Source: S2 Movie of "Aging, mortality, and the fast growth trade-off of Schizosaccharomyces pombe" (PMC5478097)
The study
The authors follow single-cell lineages of the fission yeast Schizosaccharomyces pombe for many generations in a "Mother Machine"-like microfluidic device, to ask whether division and survival change with replicative age. Cells sit in single file in narrow observation channels; the lineage followed is the cell at the end of each channel (old-pole cell). Fresh medium flows constantly, and cells pushed out into the trench are washed away.

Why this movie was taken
It shows typical raw time-lapse data and the image processing. Strain HN0025 expresses the fluorescent protein mVenus from the constitutive adh1 promoter, in rich medium (YE) at 28°C. Left: fluorescence, grey scale. Right: the matching binary masks used to identify cells. Two rows of channels are seen; cells line up from the central dark band, so the channel ends are probably there (our inference). Images were taken every 3 min, but the printed clock (0 to 7980 min over 267 frames) implies about 30 min per movie frame. Scale bar 10 µm.

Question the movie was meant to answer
How do cells in the channels, especially those at the channel ends, behave over days in constant conditions, and how do the masks represent them?

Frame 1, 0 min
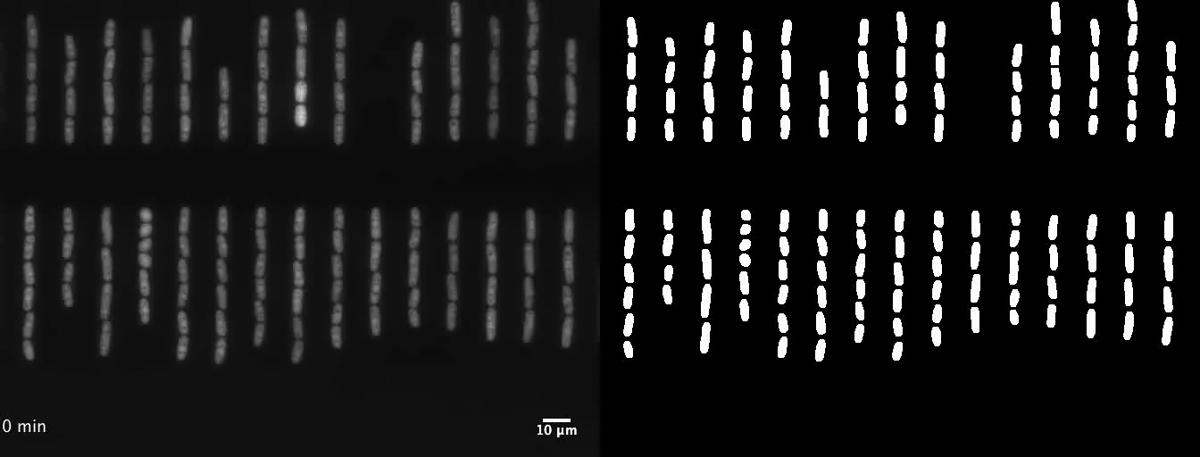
Each channel holds a single file of *Schizosaccharomyces pombe* cells, rods that extend at their tips and divide by a septum across the middle. The cell at the closed end, probably beside the central dark band, is pinned there. At each division it keeps the old pole against that end, while its sister is pushed toward the trench and eventually washed away. Because flowing medium keeps conditions constant, the experiment can ask whether this old-pole cell slows its divisions or becomes likelier to die as its divisions accumulate.

At the start, nearly all channels hold short files of separate rods, roughly 5–12 µm long, so the lineages are at different cell-cycle stages. mVenus, made constitutively, fills most cells to a similar, modest level, which suggests comparable expression and intact membranes. Two files stand out. In one upper channel the two innermost cells are much brighter, and in one lower channel the innermost cells are short, nearly round and somewhat brighter. These cells may be stressed or slow-growing, or still recovering from culture and loading; one frame cannot separate these. One upper channel is empty, most likely never loaded. The masks keep cell outline and length but discard mVenus level, so the two bright cells look ordinary there.

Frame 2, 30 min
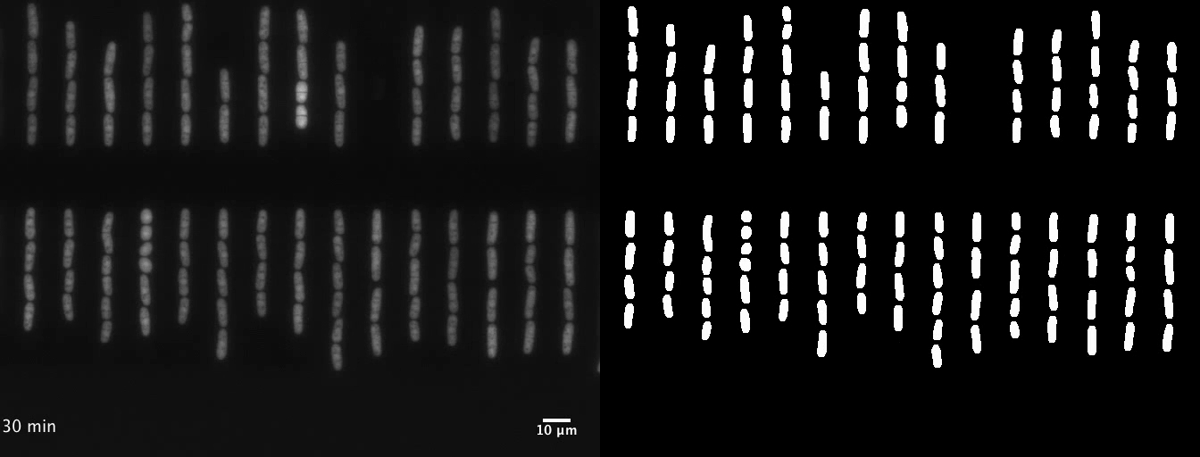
Most cells are growing at their tips under the fresh medium. In several lower channels the innermost rods have lengthened by roughly 1–2 µm in 30 min while holding their width, as expected of a cycle lasting a few hours. Because these cells are backed against the channel end, their growth pushes the file outward. Several files have lost one or two cells from the trench end, so a shorter file here means washout, not death. One long second cell in a lower channel has probably been replaced by two shorter daughters, although the division itself falls between frames.

The four nearly round innermost cells in one lower channel barely elongate while the rods beside them do. This suggests weak or absent polarized growth, perhaps from slow recovery or damage. The bright upper pair also stays bright and short. It sits farther from the channel end than its neighbours do, so an unlabelled dead cell or debris might lie behind it, in which case it would not include the true end cell.

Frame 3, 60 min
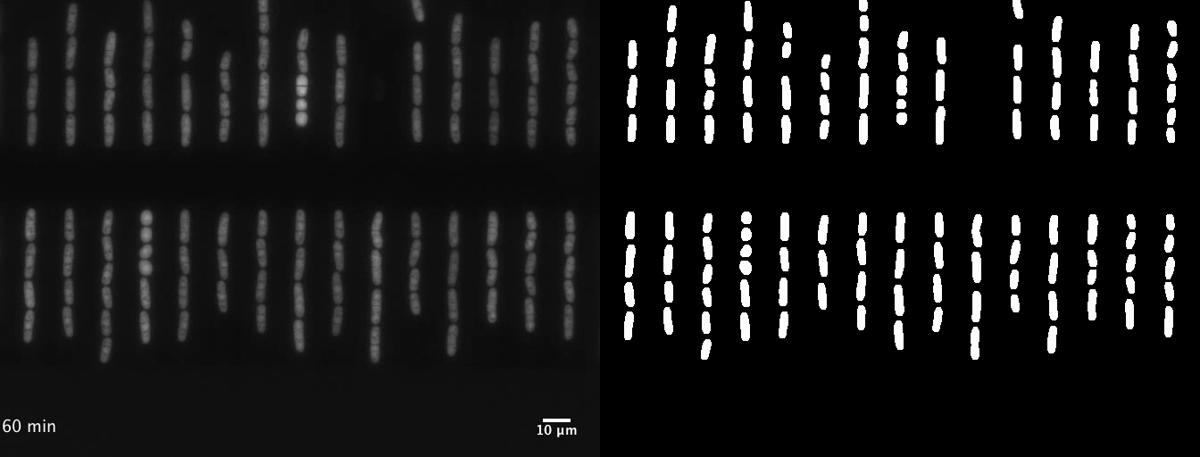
Tip growth is now giving way to division in several files, and the medium clears the surplus cells. In one lower channel the long third rod, about 12 µm, has been replaced by two daughters of 6–7 µm, while the two outermost cells have gone. In a neighbouring channel the end cell lengthened by about 1 µm and is now kinked at its middle. It is probably caught as its daughters begin to separate, since fission yeast often bend when the wall around the septum breaks unevenly. In one short upper file two rods have become four short cells, so the end cell probably divided there. At one upper trench mouth a tilted cell lies detached from its file, likely being washed out.

The bright upper pair now appears as three cells, the inner two nearly round and about 4 µm long. The innermost bright cell therefore probably divided with little growth, which argues against it being dead. The four round lower cells remain nearly static.

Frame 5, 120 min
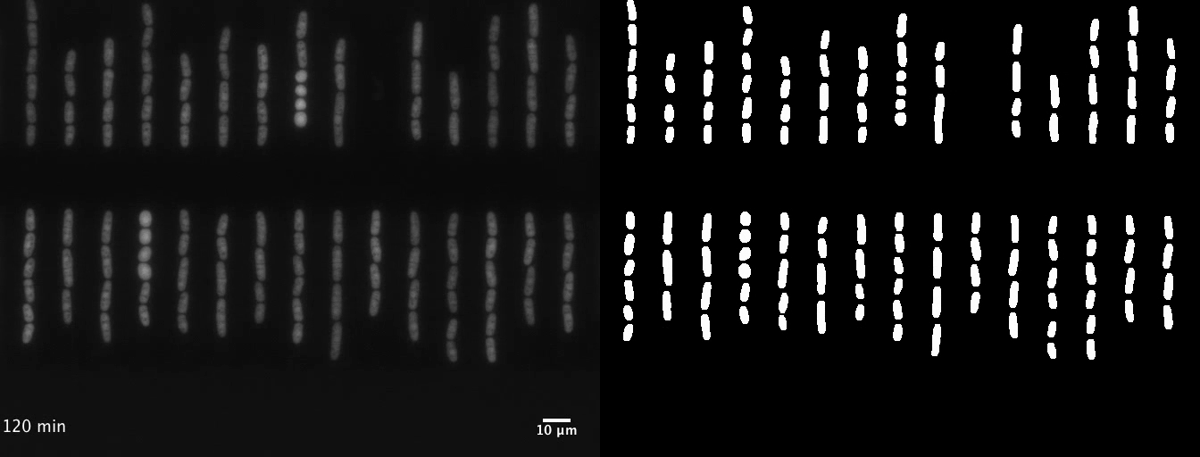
Division now sweeps through whole files, often within one 30 min step, probably because neighbours are close kin with similar cycle timing. In one lower channel the end cell reaches about 12 µm by 90 min; by 120 min the three innermost rods have become six cells of about 6–7 µm. The kinked end cell next to that file had split by 90 min, supporting incomplete septum separation, and its daughters have since lengthened by 1–2 µm. Outer cells keep being flushed out, leaving one upper file with only two.

The abnormal cells behave differently. The outer bright upper cell showed a septum-like line at 60 min and was two nearly round cells by 90 min, so division continues with little tip elongation. The four round lower cells are swelling slowly, from about 4–5 to 5–6 µm, so "static" was too strong. This suggests growth spread around the wall, probably through disturbed polarity, or osmotic swelling. They stand out more mainly because they keep their mVenus while healthy cells have dimmed by roughly a fifth since 0 min. The upper round cells dim too, so a general rise in mVenus is not supported.

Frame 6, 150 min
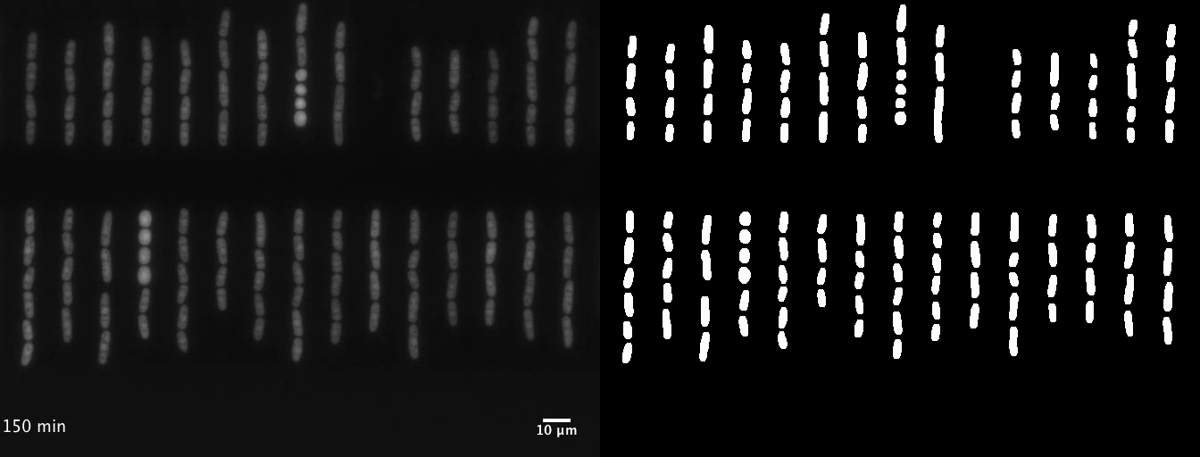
Cell division sweeps on through related cells, though not always through a whole file. In one lower channel the three innermost rods, about 10–12 µm, have all become pairs of 5–7 µm daughters, as expected for kin in similar cycle phase. Two channels away only the second rod has split; its end cell has grown to about 11 µm without dividing, so close neighbours can drift apart in timing. Some files of six short cells have lost their two outermost, while those remaining lengthen again.

One short upper file now sits 4–5 µm off its channel end. Its end cell, about 11 µm, has just become two 6 µm daughters and the old second rod still lies behind them, so every cell is accounted for: the file slid outward and no end cell lysed.

Nearby, an upper end rod has grown steadily from 10 µm at 0 min to about 20 µm, with no septum visible in the mVenus, while its relatives behind it divided by 90 min. Its growth continues but its division is delayed; a cell-cycle checkpoint or failed septation could hold it, and mVenus cannot tell which.

The four round lower cells still swell slowly, nudging their neighbours outward; the upper round cells barely change.

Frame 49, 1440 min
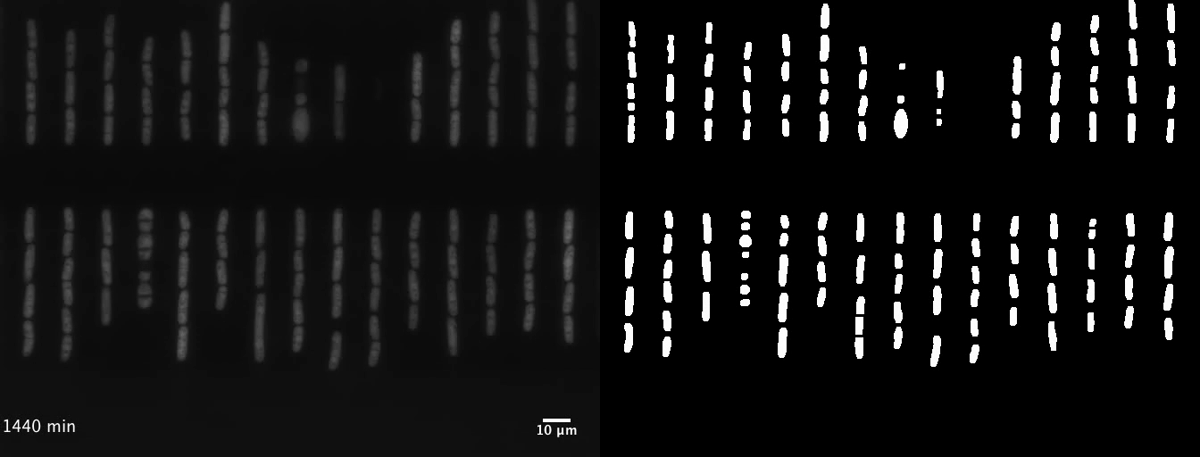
Most lineages have kept cycling through the first day, dividing about every 180 min on average. Healthy cells dimmed to a little over half their starting mVenus by about 600–750 min and have recovered slightly. The round lower cells held their level until about 390 min, so lamp drift alone is an unlikely cause; growing cells probably diluted mVenus faster than they made it while adapting to the device or to repeated illumination. The upper file that slid off its end was back in contact by 210 min, its end cell retained.

The abnormal files have failed. The four round lower cells grew to about 7–8 µm by 330 min, then laid septa one after another between 390 and 570 min. Their daughters neither grew nor separated fully; one lost its mVenus within a single step at 900 min, suggesting rupture. The innermost upper cell swelled to about 11 by 5 µm without dividing and faded steadily. A small relative behind it emptied abruptly by 1350 min.

The long upper end rod reached about 26 µm by 240 min and then divided, but both 12 µm daughters stopped growing and slowly faded: the delay preceded failure. One lower non-end rod lengthens from 13 to 21 µm without a visible septum, probably another division delay. The masks break it and the faint files into pieces, so fragments there are not divisions.

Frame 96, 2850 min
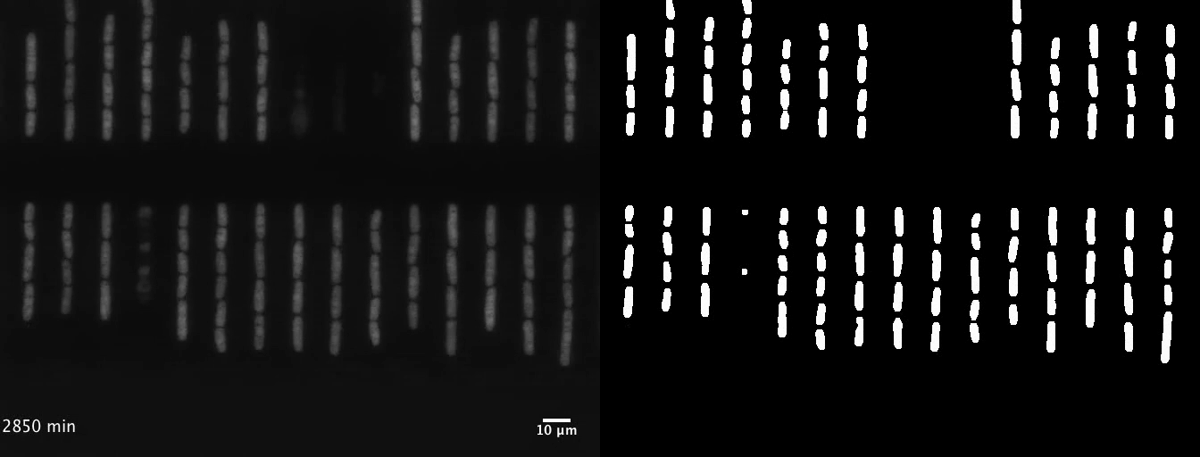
Healthy lineages are growing faster than on the first day. Their divisions now come about every 155 min on average, against about 180 min before, and their mVenus has risen again to roughly three quarters of the starting level. Recovery from an early stress, or adaptation to the channel, would fit both; ageing would predict the reverse. Each lineage made about nine divisions since 1440 min. All files active then remain populated with normal-width rods, and neighbouring end cells stay out of phase. In one lower channel the end cell has just divided at 2700 min, reaches 11 µm by 2820 min and is a short cell again at 2850 min.

An upper end cell twice delayed division, reaching about 19–20 µm near 2010 and 2190 min. It divided each time and was back to normal length by 2310 min, so such a delay need not end a lineage.

The failed cells show no recovery, which strengthens death over arrest. Some emptied within one 30 min step, near 1770 min for example, suggesting rupture, while the swollen upper cell faded gradually over the whole day, as leakage, breakdown or bleaching without synthesis would do. The masks now omit both upper remnants and reduce the lower ones to specks, so an empty mask can hide a dead lineage.

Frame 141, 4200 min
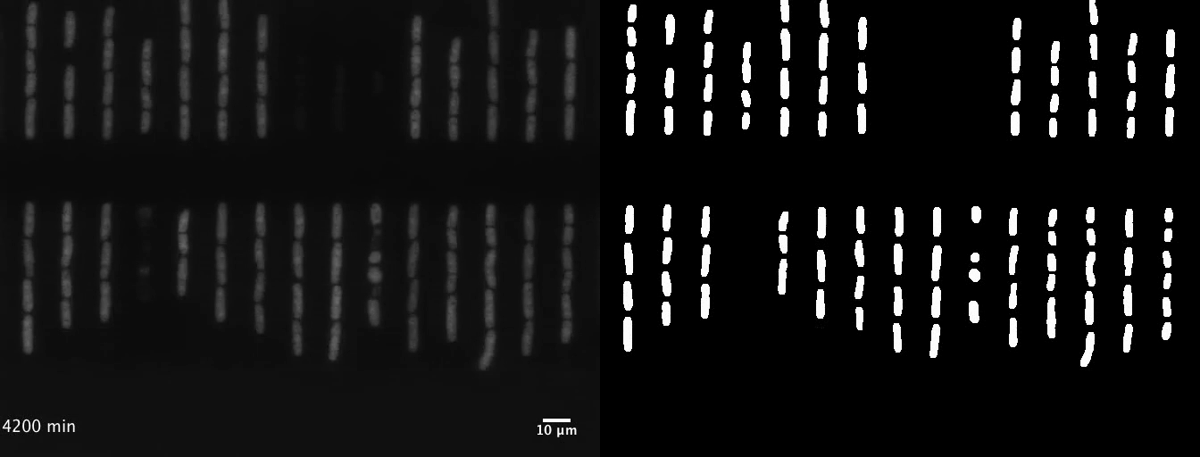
A lineage that was still dividing at 2850 min has now failed, and its decline began with a delayed division. In that lower channel the end cell grew to about 16 µm, against a usual 11–12 µm, and kinked at 3750 min. At 3780 min it was two cells, the outer already granular and almost empty of mVenus, so that daughter probably lysed at or just after separation. The end daughter has stayed at 6–7 µm and grown stubby. Between 3840 and 3960 min the two cells behind divided at short length into cells of about 4 µm; one has faded from the mask and another is rounding up. Inherited damage or a shared local stress could explain kin failing together; advanced age alone explains it less well, since younger-pole relatives are affected too.

Delay alone does not doom a cell. In the next lower channel outward the end cell reached about 28 µm by 3270 min, then divided; its daughters divided again by 3360 min, and its descendants were normal in length by 3480 min.

All other active files still cycle, about every 150 min on average, so no slowing is evident. One lower file sits about 2 µm off its end. Two upper files slid 6–7 µm off and returned within 60–90 min, so sliding is plausible there too. The masks omit the old remnants entirely.

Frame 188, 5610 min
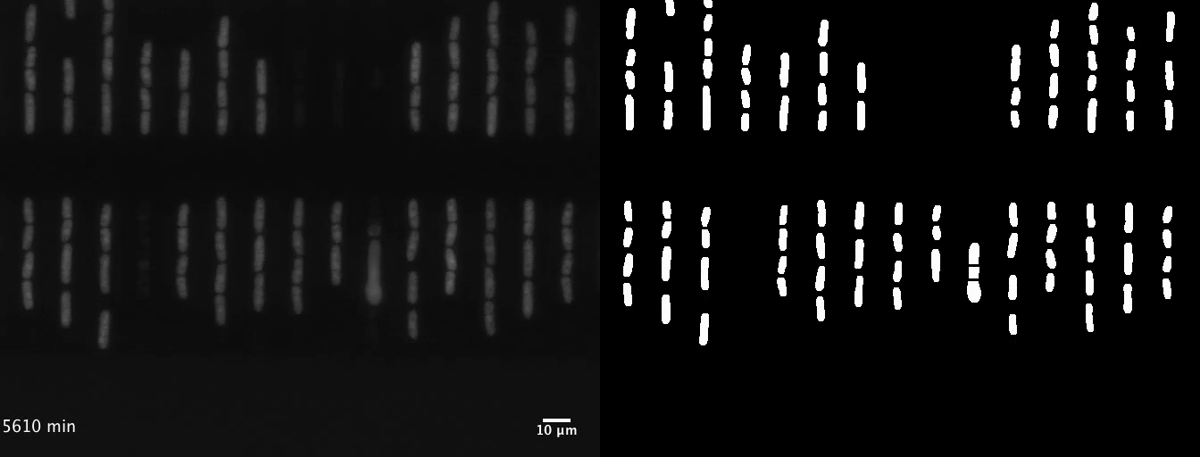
The failing file has not recovered, but one of its cells grew on for about a day before stopping. The rounded cell seen at 4200 min swelled to about 5 µm across by 4320 min. From about 4440 min it pushed out a straight, rod-width extension toward the channel end, reaching about 22 µm by 5130 min without dividing. The club shape was therefore made bulb first, by one cell that lost polarity and then regained growth at a single tip while division stayed blocked. Its extension shoved a small rounded relative roughly 10 µm toward the channel end. The body is unchanged in shape from 5460 min, consistent with arrest or death, although it retains mVenus.

Its relatives died around it. The outer rod emptied between 4650 and 4710 min, suggesting rupture. The old-pole end cell developed dark, vacuole-like patches, faded and was lost by 5250 min, so the dim remnant now left is the displaced relative. The file failed in stages, cell by cell. Breaks in the club's mask come and go, so they are not divisions, and the mask misses the small remnant.

All other active files stay populated. End cells divide about every 155 min on average, without obvious slowing at 93 h. The lower file that sat off its end is back in contact, supporting sliding.

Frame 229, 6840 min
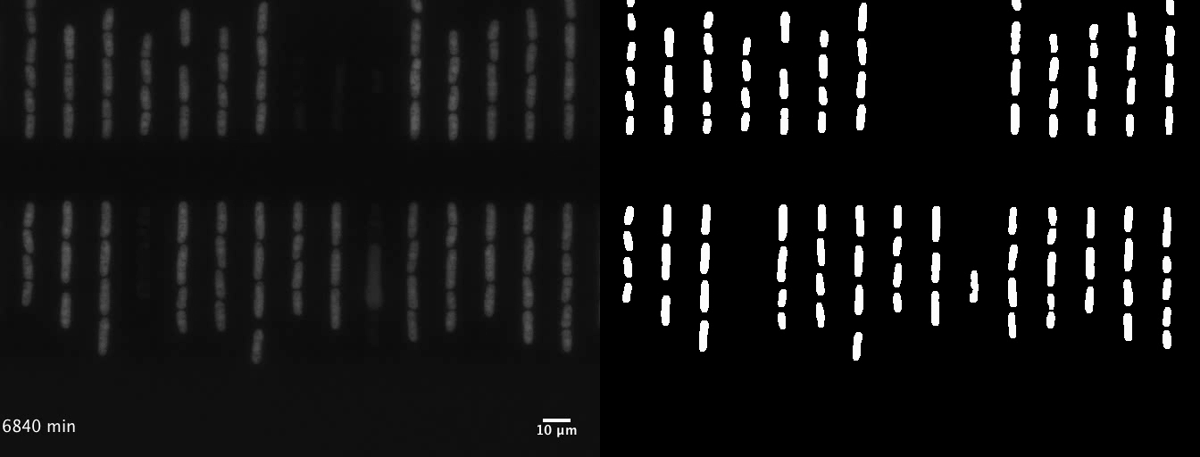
The surviving lineages are still proliferating at 114 h. Every file active at 5610 min remains populated with normal-width rods and fairly even mVenus, so no lineage visibly failed over these 20 h. Beside the failed file, one end cell divided between 6690 and 6720 min, then lengthened from about 6 to 12 µm by 6840 min without dividing. Its cycle is therefore at least 120 min, close to the earlier pace and not obviously slower despite probably 8–10 more divisions.

The club-shaped cell has neither grown nor divided. It keeps its elongated outline but is much dimmer, which strengthens death, with mVenus leaking, degrading or bleaching without replacement. Its mask shrinks and breaks because the signal falls below threshold, not because the cell shrinks. Neighbouring files stay healthy, so any shared stress was probably confined to that channel, or the damage was inherited.

One upper file sat about 5 µm off its end at 6690 min and has nearly closed the gap, again favouring sliding, though an unseen end-cell loss remains possible.

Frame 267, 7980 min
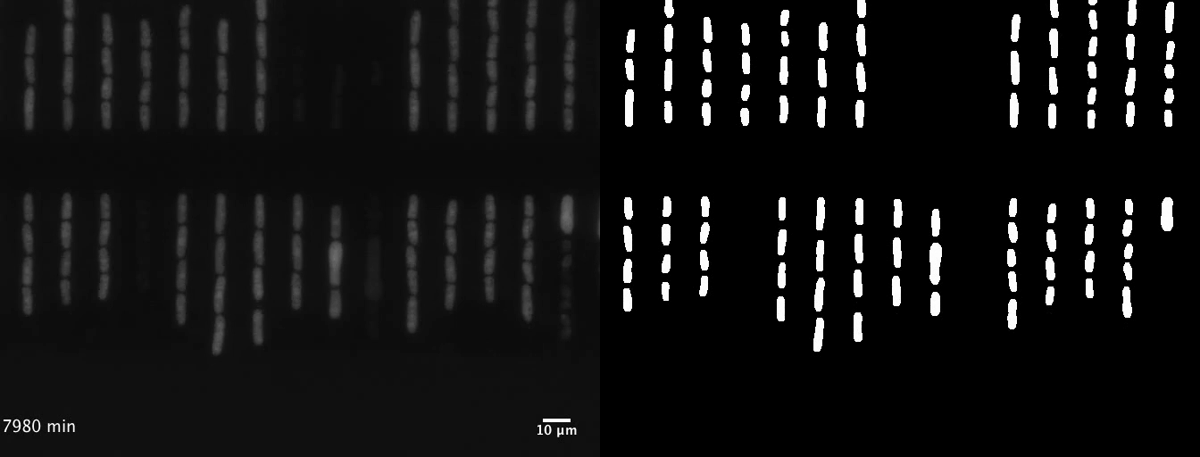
Two lineages that were healthy at 6840 min are now failing, in different ways. In the outermost lower channel the whole file went wrong together. Its cells divided by 7170 min, then grew only to 9–10 µm, widening slightly and gaining mVenus. All four formed septa by 7410 min and became rounded short cells by 7470 min. Six of the eight lost most of their mVenus within the next two hours and the second cell by 7770 min, so relatives died nearly in step, as inherited damage would predict. The old-pole cell outlasted them. It has lengthened from about 5 to 12.6 µm at about 4.5 µm width, rich in mVenus, with no division for over 500 min, so it is probably alive with division blocked.

In the file beside the club-shaped cell, the end cell stopped growing at about 10 µm near 7470 min. The second cell reached about 22 µm before dividing, and its inner half now widens and brightens. The file slid 4 µm off its end near 7600 min with the same end cell still in place; without growth it has not returned. This failure next door weakens my view that stress was confined to one channel.

Other files keep cycling, about every 155 min on average, some at 120 min. At 133 h, failure remains sporadic, without obvious slowing in the survivors.

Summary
Fission yeast rods grow at their tips and divide across the middle. The old-pole cell keeps its place at the probable channel end, while its relatives are pushed into the trench and washed away. Each surviving lineage divided about 50 times in 133 h. End cells averaged about 180 min per division on the first day and about 155 min from 1500 min onward. Healthy mVenus fell to a little over half by about 700 min, then partly recovered as growth sped up.

Of 29 loaded files, 23 still look healthy at the end. One upper and one lower file held rounded cells from the start. The lower cells swelled, laid septa once at 390–570 min, then stopped and faded. The upper innermost cell swelled undivided and left the mask by about 2700 min. A neighbouring upper end cell reached 26 µm, divided once by 270 min and stopped. One lower file began failing at about 3750 min; one of its cells ballooned, then grew a long extension that made it club-shaped. Two more lower files failed from about 7400 min.

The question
The movie answers partly. Most end cells keep growing and dividing for 133 h without slowing (compare 120, 1440, 5610 and 7980 min); the only trend is an early speeding up. Four end lineages failed in about 1,260 counted divisions, roughly 0.3% per division, a number too small to test for an age effect. Related work reports constant division and death rates in old-pole lineages, with death at 0.5–1.2% per generation (PMC5597794). Two files were abnormal at 0 min, before any recorded ageing, and younger relatives also fail, so end position alone does not explain death. Files that slid off their ends usually returned, and the displaced files followed cell by cell at 150 and 7600 min kept their end cells.

The masks follow healthy rods well (120 min) but discard mVenus level, fragment faint cells (1440, 5610 min) and omit remnants (7980 min), so a vanished mask does not date death.

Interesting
1. Delayed division can be survived. End cells of 19–20 µm (2010, 2190 min) and 28 µm (3270 min) divided and returned to normal, whereas those of 26 µm (240 min) and 16 µm (3750 min) were followed by failure. Elsewhere 28% of dying cells were abnormally long, which was linked to DNA-damage checkpoints (PMC5332158). The contrast is sure, the cause a guess. A DNA-damage focus marker with a nuclear label would test it.

2. Relatives in one file fail together, yet not identically. In the outermost lower file every cell septated at 7410 min and most emptied within hours, but the end cell grew on. In another device 66% of a dying cell's last siblings never divided (PMC5332158), which fits damage shared at division. Some cells emptied within one 30 min step (900, 1350 min), suggesting rupture; others faded over hours to days. Kin failure is sure, rupture a guess. The 3 min images with a membrane-impermeant dye would help.

3. Some failing cells swell and gain mVenus (4320, 7980 min), so synthesis probably continues while polarity or division fails, although thickness also adds signal. The bulb of the club-shaped cell formed before its extension, so one cell lost polarity and regained it. Polarity and septum markers would test this.

4. Four of the six failing files form two neighbouring pairs. Local flow, channel defects or leaked products could contribute, but chance is quite possible. Many devices with channel-position statistics would test this.

